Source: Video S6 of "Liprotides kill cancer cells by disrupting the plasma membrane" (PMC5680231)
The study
Liprotides are complexes of partly unfolded α-lactalbumin with oleic acid, related to HAMLET. The authors treat cultured human cancer cells with liprotides prepared at 20 °C (lip20) or 80 °C (lip80) and test how they act on the cells, and whether extracellular calcium and the plasma membrane repair protein annexin A6 (ANXA6) matter.

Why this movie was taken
It is the with-calcium half of a pair; the other movie uses medium without calcium. MCF7 breast carcinoma cells expressing ANXA6-GFP (green) receive 212 µM lip80 at time 0. Membrane-impermeable Hoechst, a DNA dye, reports loss of membrane integrity by staining nuclei. The caption calls it blue, but it appears red in this file. Single panel, spinning disk confocal, 63x objective. The printed clock (h:min:s) runs from 0 to about 30 min over 294 frames, on average about 6 s apart. Scale bar 9 µm.

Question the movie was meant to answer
With calcium in the medium, does the amount or location of ANXA6-GFP change after lip80 is added, and does Hoechst enter the cells; if so, when and in which cells?

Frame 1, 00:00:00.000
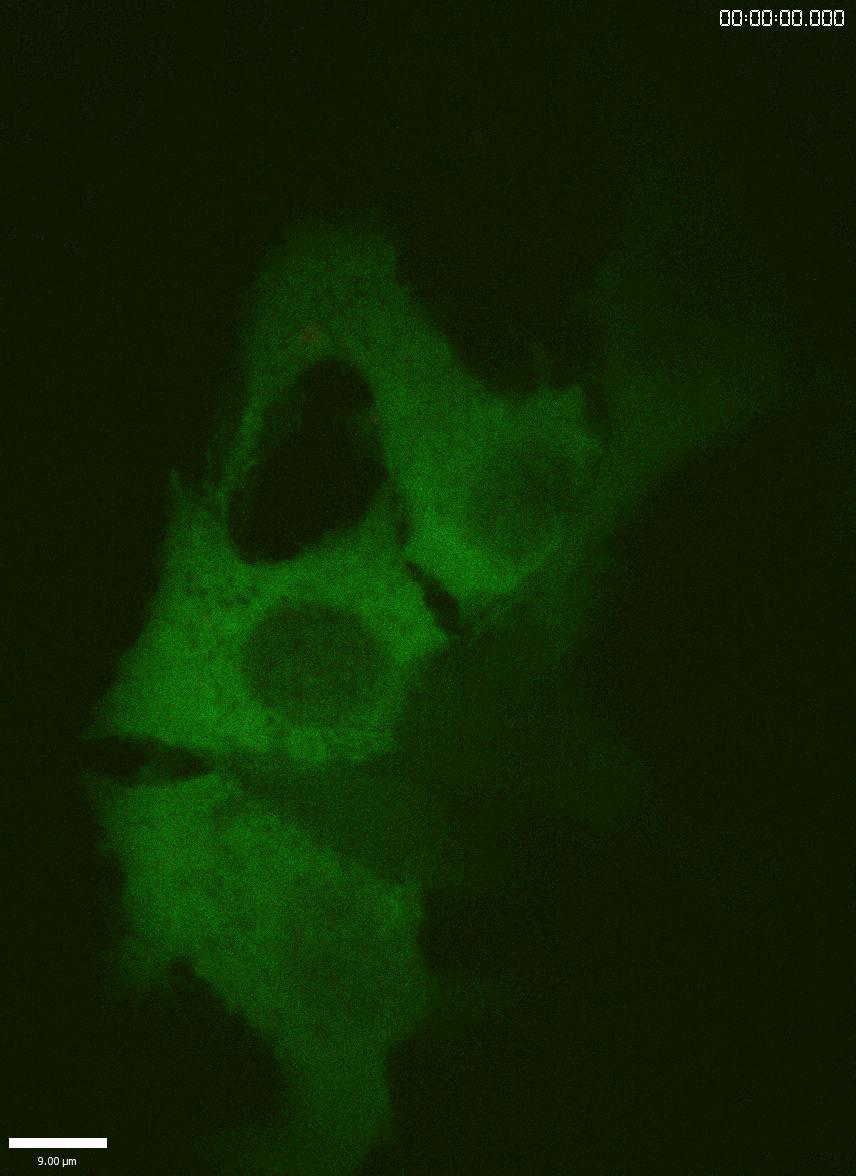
These MCF7 cells are at rest, with their plasma membranes still separating a low-calcium cytosol from calcium-rich medium. Annexin A6 works as a calcium sensor for membrane damage: it is known to stay largely soluble at resting calcium (around 100 nM), and to bind negatively charged phospholipids on the inner membrane face when calcium rises. At a wound, incoming calcium recruits it to the torn edge, where it helps fold and constrict the membrane closed.

Lip80 delivers oleic acid and partly unfolded α-lactalbumin to the cell surface. The experiment asks whether that lets in enough calcium to move ANXA6, and whether the membrane then fails badly enough to admit Hoechst, which would light up on nuclear DNA. The two reporters can separate calcium entry from outright permeability to the dye.

For now ANXA6-GFP is spread through the cytosol of three well-expressing cells, with no continuous rim at their edges, which fits low calcium. Their nuclei hold less of it, clearest in the middle cell; small dark spots in the cytoplasm are probably vesicles or other organelles that exclude it. Dimmer neighbours probably express less or lie partly out of focus. No nucleus is Hoechst-stained, so these membranes still exclude the dye. The cells are spread and touch their neighbours in places, with open gaps between them.

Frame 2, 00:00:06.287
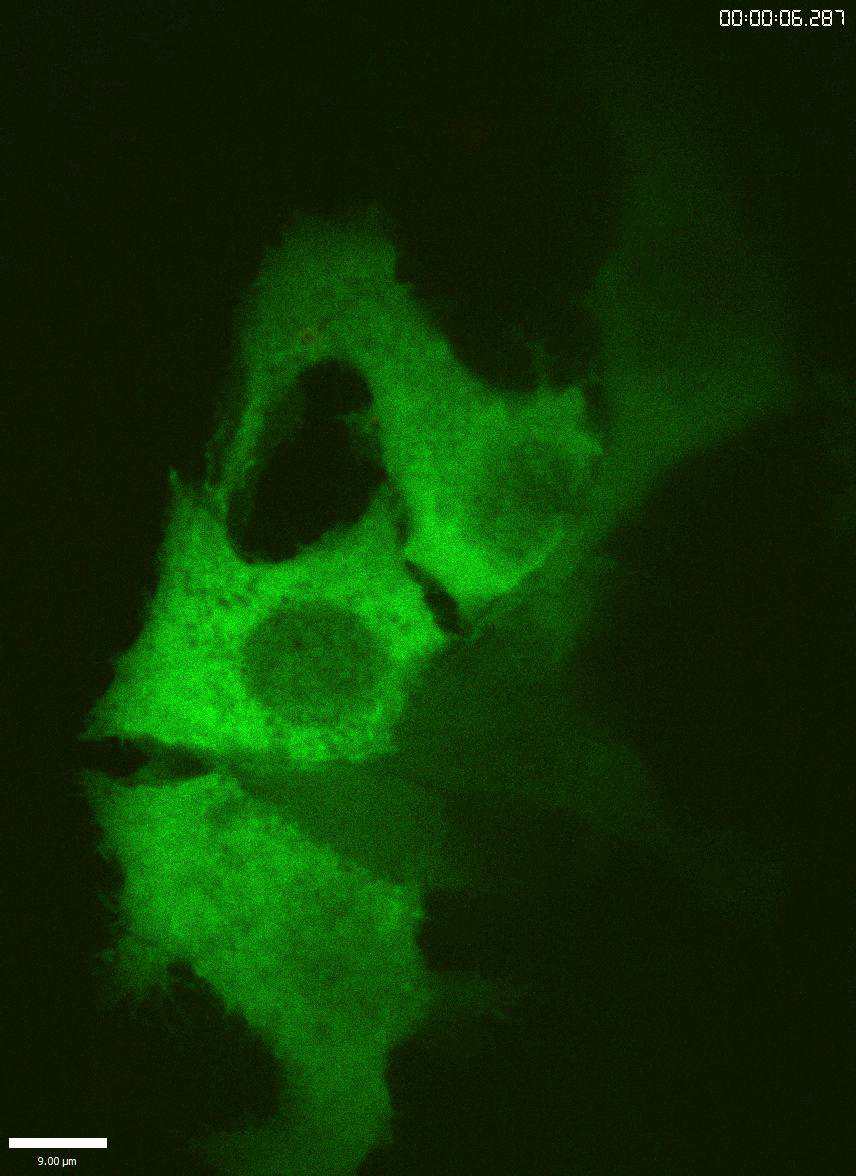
These cells have probably not responded to lip80 yet. ANXA6-GFP looks roughly twice as bright in every expressing cell, the dim neighbours included, but six seconds is far too short to make and mature new GFP fusion protein. A rise shared by all cells, with the nuclei brightening too, is more likely a change in focus or illumination than in the amount of ANXA6.

Its location is the better readout, and that has held: ANXA6 still fills the cytosol, remains lower in the middle cell's nucleus, and forms no continuous rim or patches at the plasma membrane. Cytosolic calcium has therefore probably not risen enough to drive it broadly onto membranes. The fine, finger-like extensions now clearer along the lowest cell's edge and beside the upper cell are probably existing filopodia or retraction fibres brought into view, since the cell outlines have barely moved. No nucleus has taken up Hoechst, so the membranes still exclude the dye.

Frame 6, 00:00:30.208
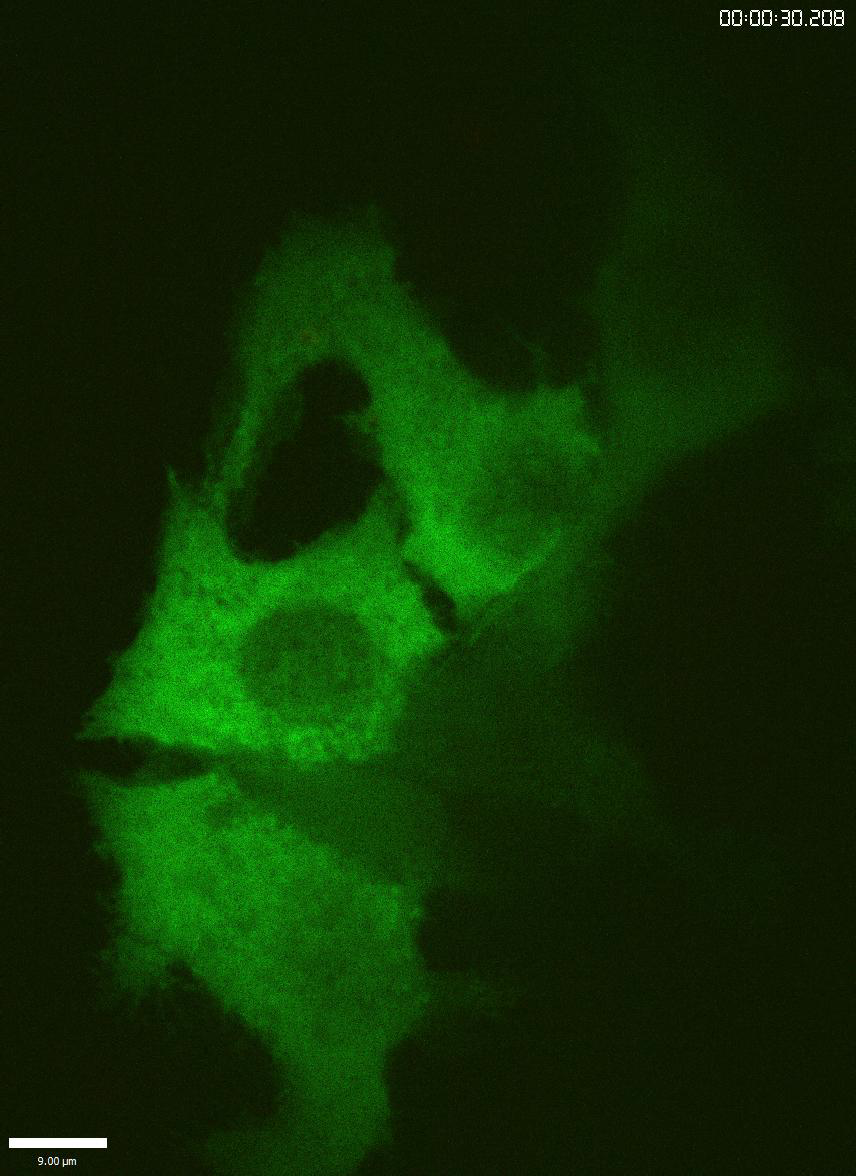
Half a minute after lip80, the cells still show no clear response. ANXA6-GFP remains dispersed through the cytosol, with no lasting rim or patches along the plasma membrane, so cytosolic calcium has probably not reached the level that drives ANXA6 broadly onto phospholipids. A small or very local rise could still go unseen. Lip80 may already be inserting oleic acid into the membrane, but neither reporter would show that step by itself.

ANXA6-GFP dims gradually in all the cells, most likely from bleaching or focus drift. Leakage is a poor explanation: a hole that passed this roughly 100 kDa fusion protein should also admit Hoechst, a molecule of about 0.5 kDa, yet no nucleus is stained. The middle cell's nucleus still holds less ANXA6 than its cytosol, as expected for a protein too large to diffuse easily through nuclear pores. Cell outlines and contacts are essentially unchanged, with no obvious swelling, retraction or blebbing.

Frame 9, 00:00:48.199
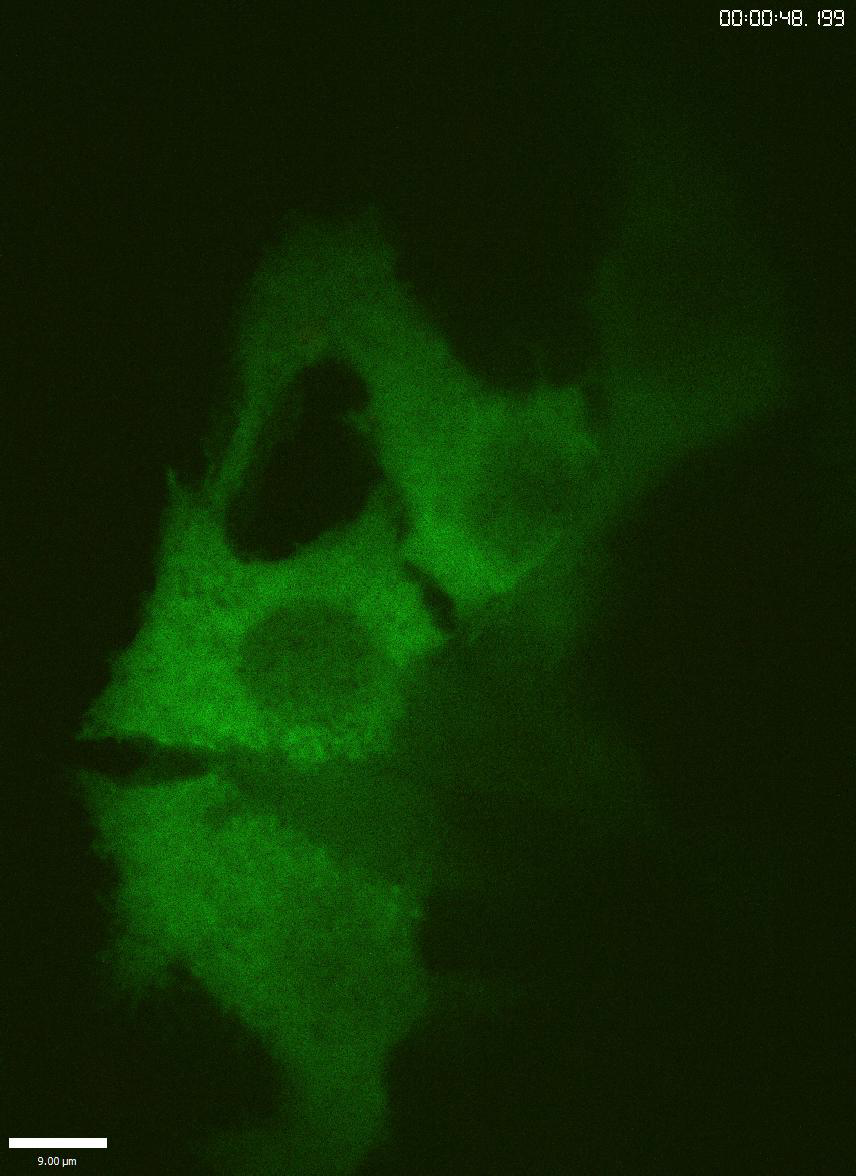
The cells still show no visible response to lip80 at 48 seconds. ANXA6 stays dispersed through the cytosol, with no new rim or patches at the plasma membrane, and no nucleus has taken up Hoechst. In laser-wounded cells, annexins gather at the injury within seconds of calcium entry, so a large calcium leak here should already have moved ANXA6. More likely, lip80 is still reaching the cells, or its oleic acid has not yet built up enough in the membrane to make it leaky. Pumps and exchangers may also be clearing a small calcium influx.

ANXA6-GFP keeps fading smoothly in all the expressing cells, and the middle cell's nucleus dims along with its cytosol. That shared decline, with no shift between compartments, still favours bleaching or focus drift over loss of the protein. The small ring-like ANXA6 pattern at this cell's lower margin was already there, so it is not a new recruitment site. Cell shapes and contacts hold steady.

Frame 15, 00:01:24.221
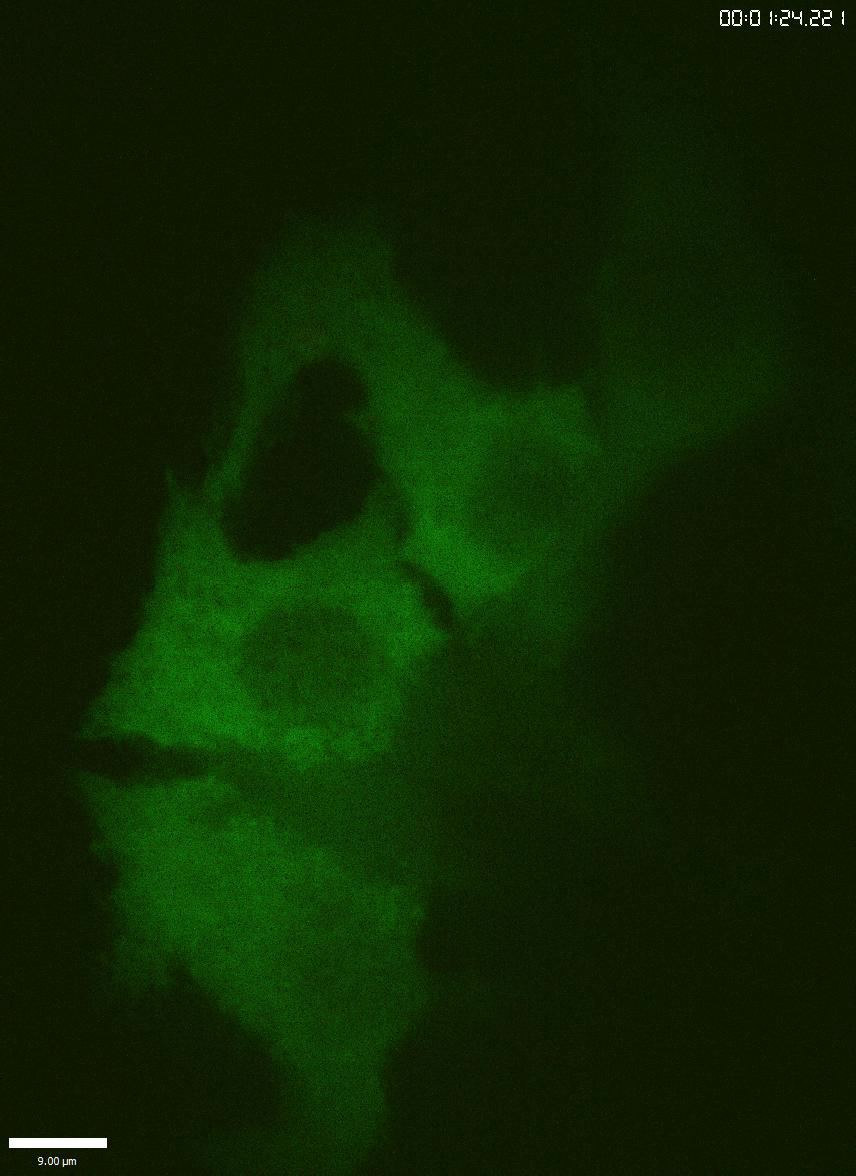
The cells still show no visible response at 84 seconds. ANXA6 remains dispersed in the cytosol and lower in the middle cell's nucleus, and no rim or patches form at the plasma membrane. No nucleus has taken up Hoechst. Cytosolic calcium has therefore probably not risen, or not long enough, to hold ANXA6 on the membrane, even though calcium is plentiful outside. Lip80 may still be loading the bilayer with oleic acid below the level that makes it leaky, or pumps may be keeping pace with a small leak; these frames cannot tell which.

ANXA6-GFP keeps fading in cytosol and nucleus together. The ring-like pattern at the middle cell's lower margin, the small vesicle-like gaps and the fine edge extensions blur in step with the fade, which points to focus drift as the main cause: bleaching would dim the cells without softening their detail. Organelle change is not needed to explain it. The cells keep their outlines and the gaps between them, with no clear blebbing or retraction.

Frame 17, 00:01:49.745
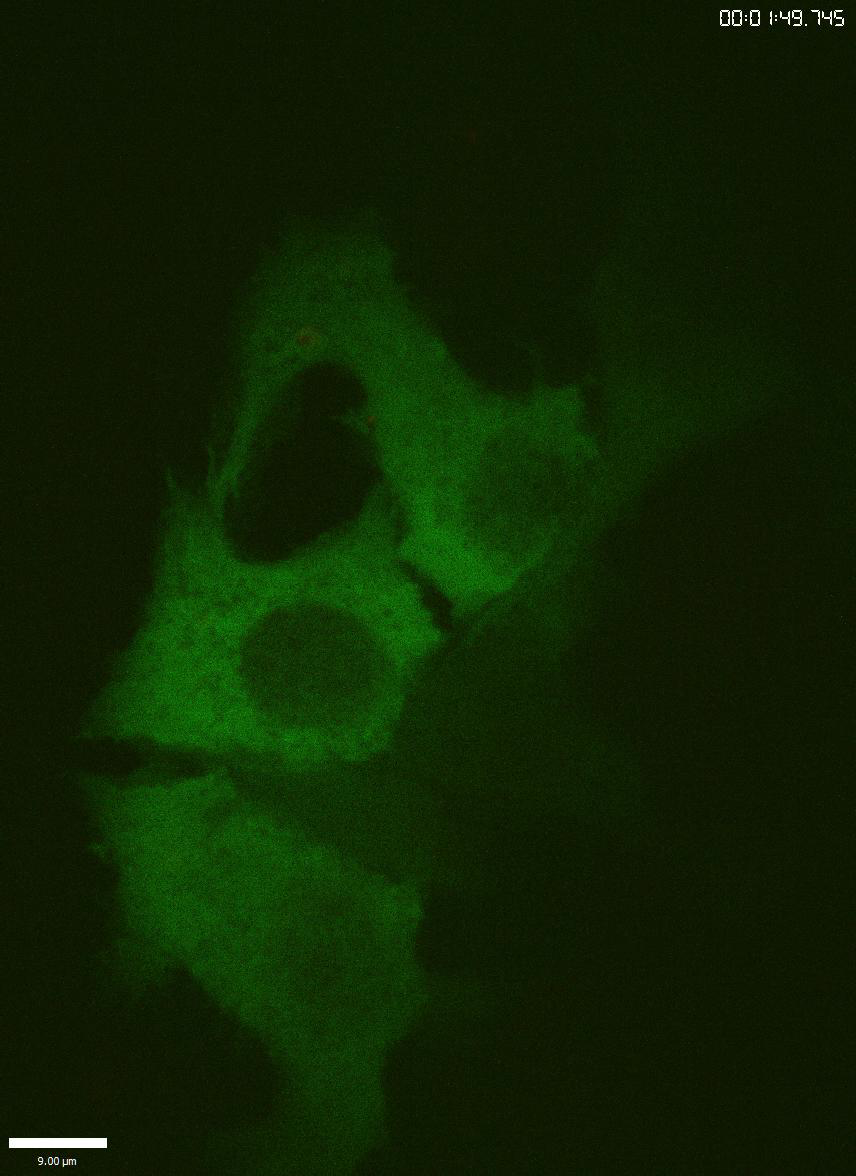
The cells still keep ANXA6 dispersed in the cytosol, with no rim or patches at the plasma membrane, so a large, sustained calcium rise remains unlikely at 110 seconds. The middle cell's nucleus now stands out more sharply, and the nuclei of the upper and lowest cells are easier to make out. Vesicle-like gaps and fine edge extensions return at the same time, after a pause of about 19 seconds in the recording. That supports refocusing, with less out-of-plane cytosol blurring the nuclei, over ANXA6 leaving them.

The upper cell shows a tiny spot in the Hoechst channel, in the cytoplasm above the gap, with a fainter one at the gap's edge. Both were present from the first frame, weakened while focus drifted and have now come back, so lip80 did not create them. Both are far too small to be nuclei; an autofluorescent lysosome or dye-binding debris is possible. No nucleus shows a clear new gain of Hoechst, so the membranes still exclude the dye, and cell outlines and contacts hold.

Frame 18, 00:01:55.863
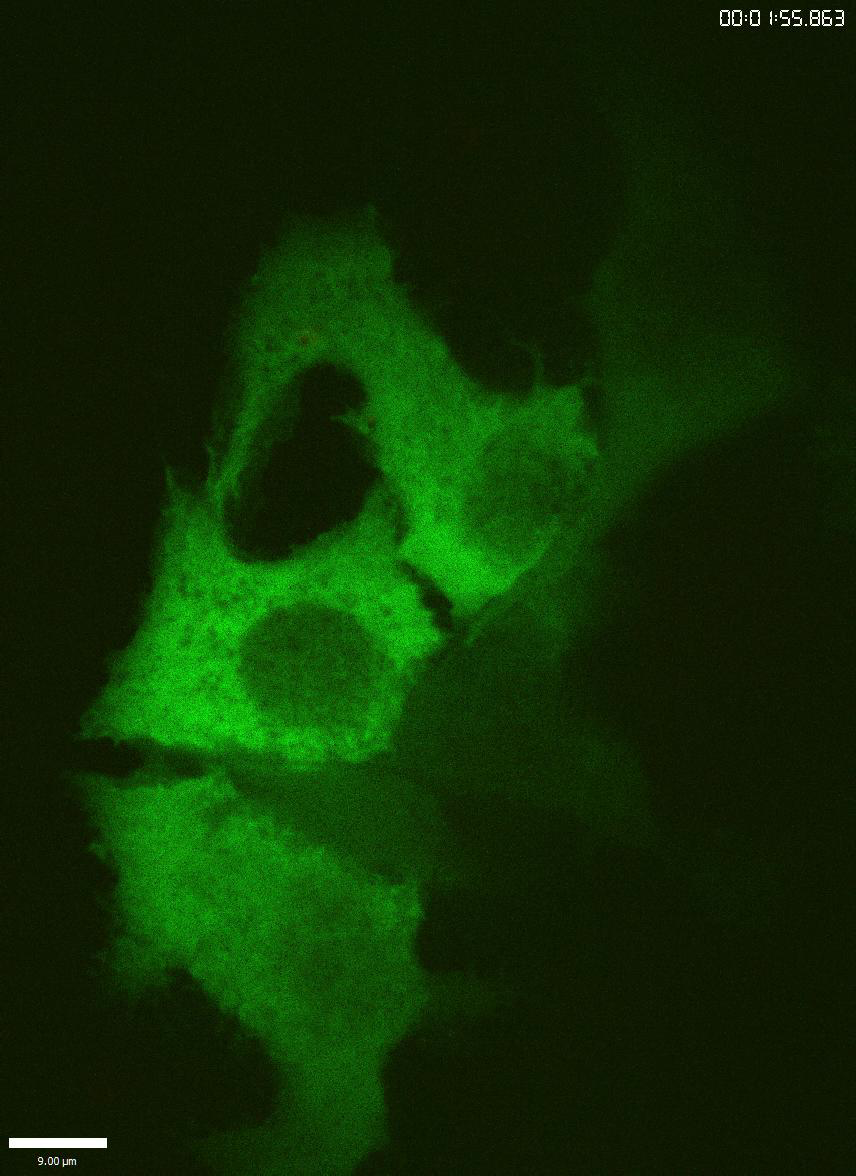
The cells still show no clear response to lip80. ANXA6-GFP roughly doubles in brightness within six seconds, but cytosol, nuclei and dim neighbours all gain together, as they did at the start of the movie. Neither new synthesis nor membrane recruitment would do that; a change in illumination or detection after the recording pause is more likely. Permanently bleached GFP would not recover this fast, so the fade before the pause was mostly optical and the cells have kept their ANXA6.

With the stronger signal, ANXA6 is still seen filling the cytosol around vesicle-like gaps, and the middle cell's nucleus still holds less of it. The finer edge extensions are easier to see, but no continuous rim or patches form at the plasma membrane, so a large calcium rise remains unlikely. No nucleus is Hoechst-stained, and the small spot in the upper cell's cytoplasm has not grown. Cell outlines and contacts hold.

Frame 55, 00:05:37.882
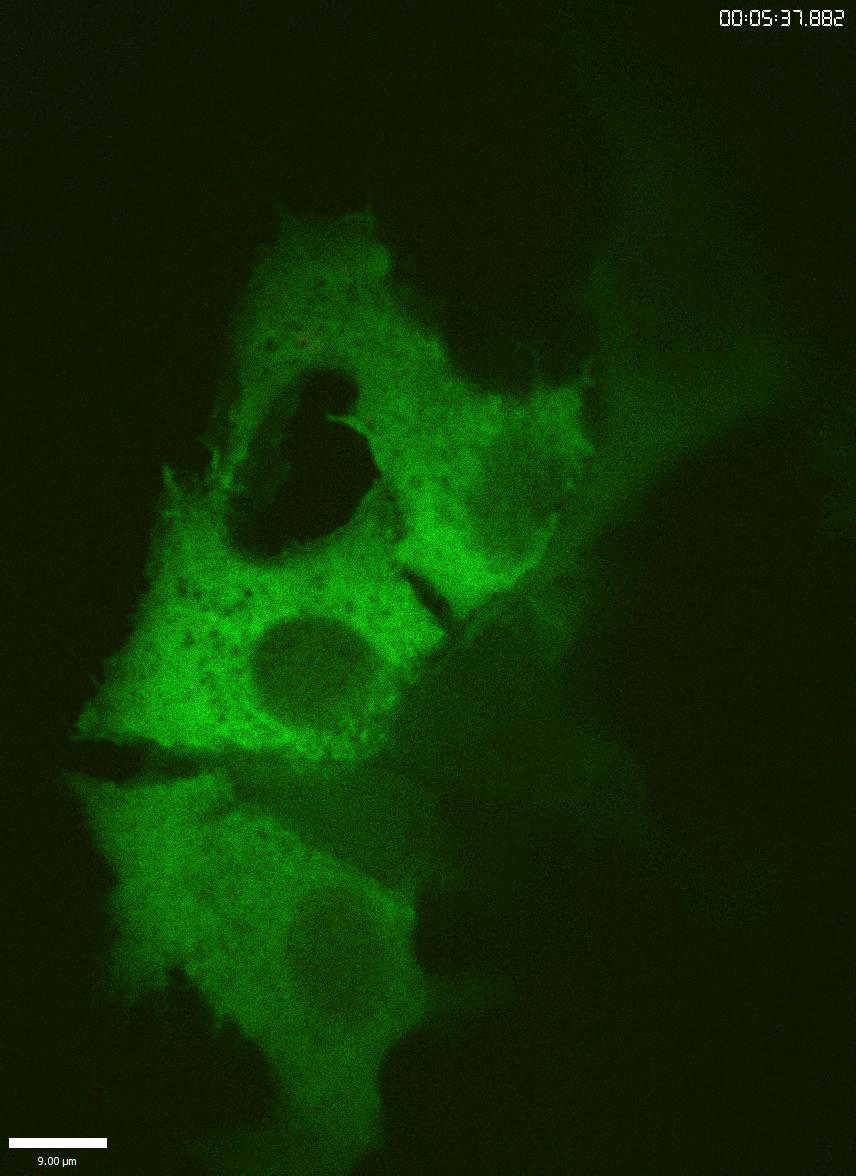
More than five minutes after lip80, the cells still show no clear ANXA6 response. The protein stays dispersed in the cytosol, with no continuous rim or caps, so a large, sustained calcium rise remains unlikely. Hoechst still stains no nucleus clearly; averaged over several frames there is at most a trace in the lowest cell's nucleus and in a large nucleus of a nearly ANXA6-GFP-negative cell, so the membranes exclude most of the dye.

Subtler changes build up gradually. The middle cell's nucleus becomes sharper and narrower in outline, and the lowest cell's nucleus emerges from the cytosolic haze. Dark vesicle-like gaps in the middle cell stand out more, and the ragged cleft between the middle and upper cells smooths into a slit. A shift in focal plane could explain most of this, though early nuclear shrinkage or vesicle swelling cannot be excluded. The upper cell also shows a small rounded bulge at its top edge, possibly a first bleb, where the membrane would be lifting off the actin cortex. The bulge contains ANXA6 at about cytosolic brightness, so it does not by itself indicate repair.

